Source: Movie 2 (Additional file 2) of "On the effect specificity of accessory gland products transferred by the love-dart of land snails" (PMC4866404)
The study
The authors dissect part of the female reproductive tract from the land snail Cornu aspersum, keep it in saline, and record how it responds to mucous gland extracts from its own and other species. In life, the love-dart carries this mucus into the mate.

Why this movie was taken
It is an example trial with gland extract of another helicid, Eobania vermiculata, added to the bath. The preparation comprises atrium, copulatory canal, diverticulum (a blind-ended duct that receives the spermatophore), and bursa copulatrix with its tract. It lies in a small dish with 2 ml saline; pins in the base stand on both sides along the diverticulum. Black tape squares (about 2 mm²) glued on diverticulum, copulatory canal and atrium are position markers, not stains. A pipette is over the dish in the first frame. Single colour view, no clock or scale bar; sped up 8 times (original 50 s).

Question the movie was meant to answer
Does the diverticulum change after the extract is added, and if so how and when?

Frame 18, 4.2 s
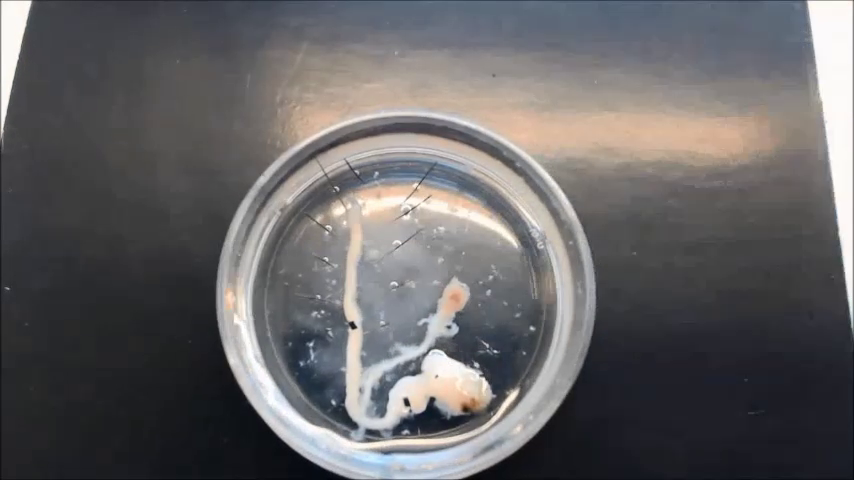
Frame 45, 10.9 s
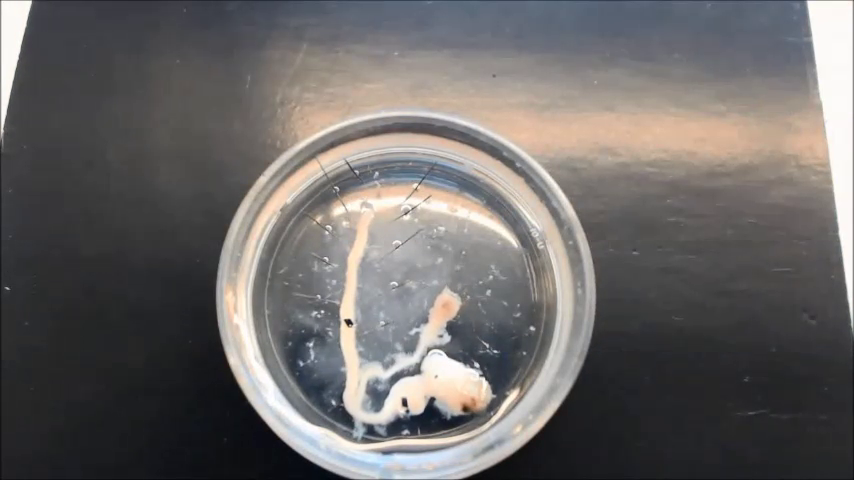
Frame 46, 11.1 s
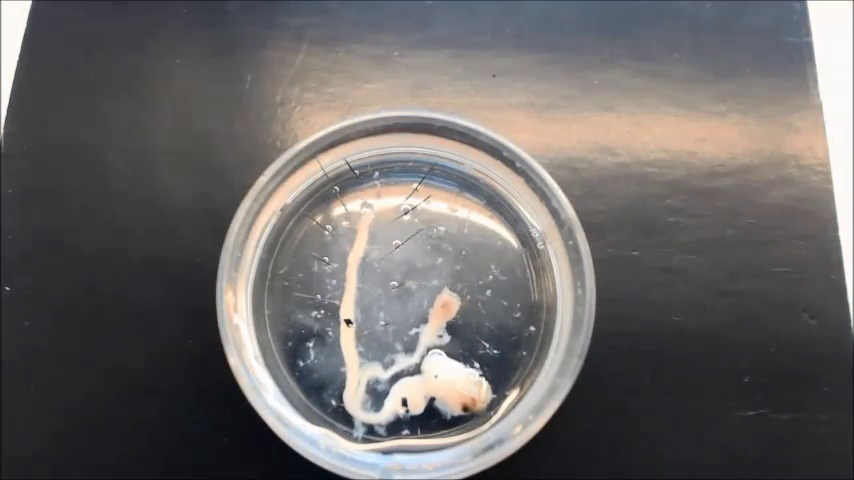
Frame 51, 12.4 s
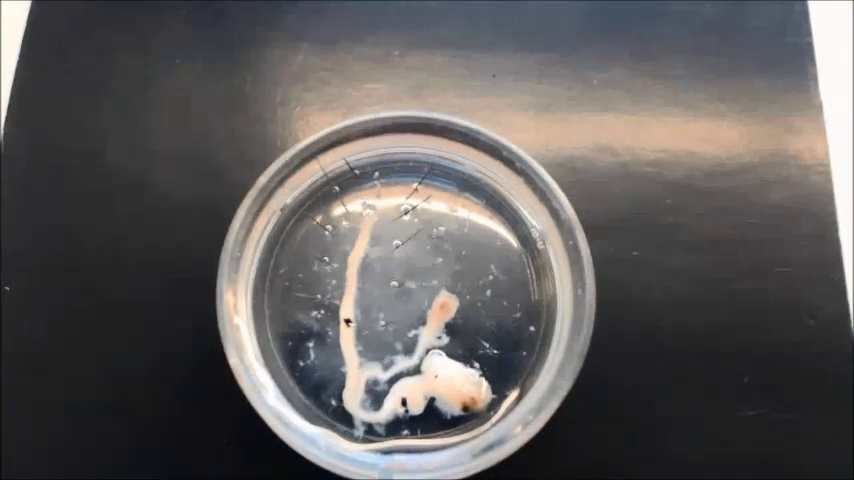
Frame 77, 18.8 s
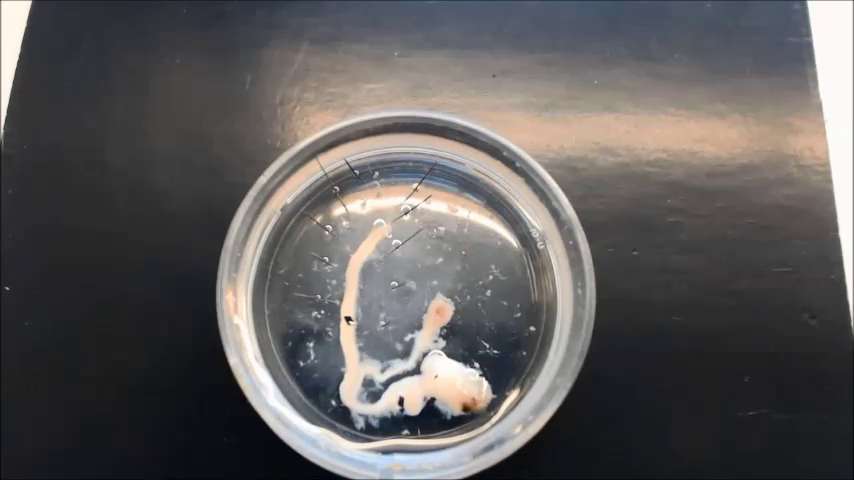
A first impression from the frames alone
The diverticulum shortens in two stages, blind end first and basal half later. Frames: up to about frame 77 the part beyond the tape bends and loses most of the length. Afterwards most of the loss is between tape and fork, while the distal arc nearly holds its length. No constriction travels between the two. Inference: the halves may differ in muscle, innervation or sensitivity, or may have met the extract at different times. In life, an order from blind end to entrance could pull the duct down over an arriving spermatophore rather than pump its contents. The background only asks about overall change.

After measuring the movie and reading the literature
Snail duct shortens at its tip end first
In the one trial filmed from the start (1 of 1), gland extract from another snail species made the closed-end half of an isolated, spermatophore-receiving duct shorten mostly within about 18 seconds and the entrance half mostly afterwards, but the two overlap and uneven delivery, a nearby pin or unequal load could explain the order.

The tests that would settle the cause (premixed extract, local application, several tapes, saline) cannot be run on these files, and the order rests on 1 of 1 trial.

After Eobania extract is added, the Cornu diverticulum shortens by 21% in 50 s, close to the published mean of 19.6%. Along the midline, the half beyond the tape falls from 122 to 102 px by frame 76 while the half between tape and fork falls from 93 to 86; from 76 to 108 they lose 0.5 and 9 px. Fork-free rays from the tape to the outer bend are flat or rising until frame 72 and then fall in all four. The tape's top edge moves about 5 px toward the tip and then back. So most distal loss comes first and most basal loss later.

It is not a clean two-stage event. Another bend landmark gives 9% basal loss by frame 76; the stretch just basal to the tape widens early and only the stretch near the fork widens late. Both halves shorten slowly after frame 108. With generous landmark error the probability that distal leads is 0.88. A width map showed no travelling constriction, though it was not validated on a known one.

Camera motion is excluded. Tilt is bounded to 1-2 px by the shallow liquid (inference).

Cause is open. Extract haze meets the distal half first but reaches the basal side in under a second, against a lag of about 8 s; haze is not the active substance. The tip's surface reflection joins a pin's between frames 76 and 78, close to when distal loss stops. The tip moves on smoothly through contact, but I cannot show that the slowing came before it. The other end is loaded by canal and atrium, and the canal marker moves in the same period. Regional muscle or sensitivity is possible, not shown. Pulling the duct over a spermatophore is untested.

Movie 1 does not film onset; there the distal half bends while the markers near the fork barely move.

The source paper and all five of its figures give whole-organ length only. The nearest paper, PMC5358325, has saline and body-wall controls but 5-min pictures and whole length. Koene and Chase 1998 and Lind 1973 were not opened. What is left as new is an order over seconds in one preparation.

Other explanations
1. Uneven delivery of extract (about 25% as main cause of the order). For: the pipette works beside the distal half and whitening appears there at f6 (114 to 141) while the patch right of the basal half is unchanged at 98. Against: basal patches whiten at f7-9 (98 to 117; 58 to 100), under 1 s later, against a length lag of about 8 s. Haze does not measure active dissolved substance. Untested.

2. Mechanical arrest and unequal load (about 25%). For: the tip's surface reflection merges with a pin's between f76 and f78 and the tip ends against that pin, close to when distal loss stops. The blind end is free, while the other end is loaded by canal, tract and atrium (inference). Against: the tip keeps moving smoothly through contact (y 224.7 at f72, 229.9 at f84, 235.5 at f102). I cannot show that distal loss ended before contact, because that timing rests on hand-placed tips.

3. Landmark error, or the copulatory canal moving the fork (about 20% that the lag vanishes). For: bend measures disagree on early basal loss. Against: every one puts most basal loss after f76.

4. Tilt out of plane (under 5%): depth bound and widening. Movie 1 shadows show the organ can leave the floor.

5. Shake or splice (excluded): background shifts at or below 0.25 px apart from one jolt.

6. Function, drawing the duct over a spermatophore: untested, with no spermatophore in the dish.

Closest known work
Nearest: PMC5358325 (opened), same extract on the same organ, pictures every 5 min, dose and time response, saline and body-wall controls. Same: tonic, growing, extract-specific shortening. Differs: whole-organ length only, 5-min sampling, so a stagger of seconds could not be seen.

PMC4866404 (opened, source): same movie and whole-organ shortening; no regional or time analysis.

PMC5743536 (opened, passages): review sentences on contraction and shortening, nothing regional.

Not opened and not found by search: Koene and Chase 1998 and Lind 1973, which may describe direction of diverticulum contraction.

Left as new: only the order of shortening along the duct over seconds, in one trial.

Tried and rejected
Automatic path to the canal tape: failed in several frames. First tape detection wrong at f1-18 in a check, replaced in a check. Bend edge at x 366-374 invalid after about f120. Tip-reflection tracking usable only from about f62 (correlation 0.81 or more). Tape centroid biased 1-2 px by reflections at f46-77, so the tape's top edge was tracked instead: 320.3 (f18), 315.1 (f72), 320.8 (f132), 318.1 (f198); the reversal persists. My earlier argument that distal loss had slowed before pin contact is withdrawn as too dependent on hand-placed tips. Length x width squared is not conserved in the distal part, so its early widths are probably underestimated. Movie 1 distal path lengths drop where the duct overlaps itself or segmentation cuts it, so they were not used as shortening.

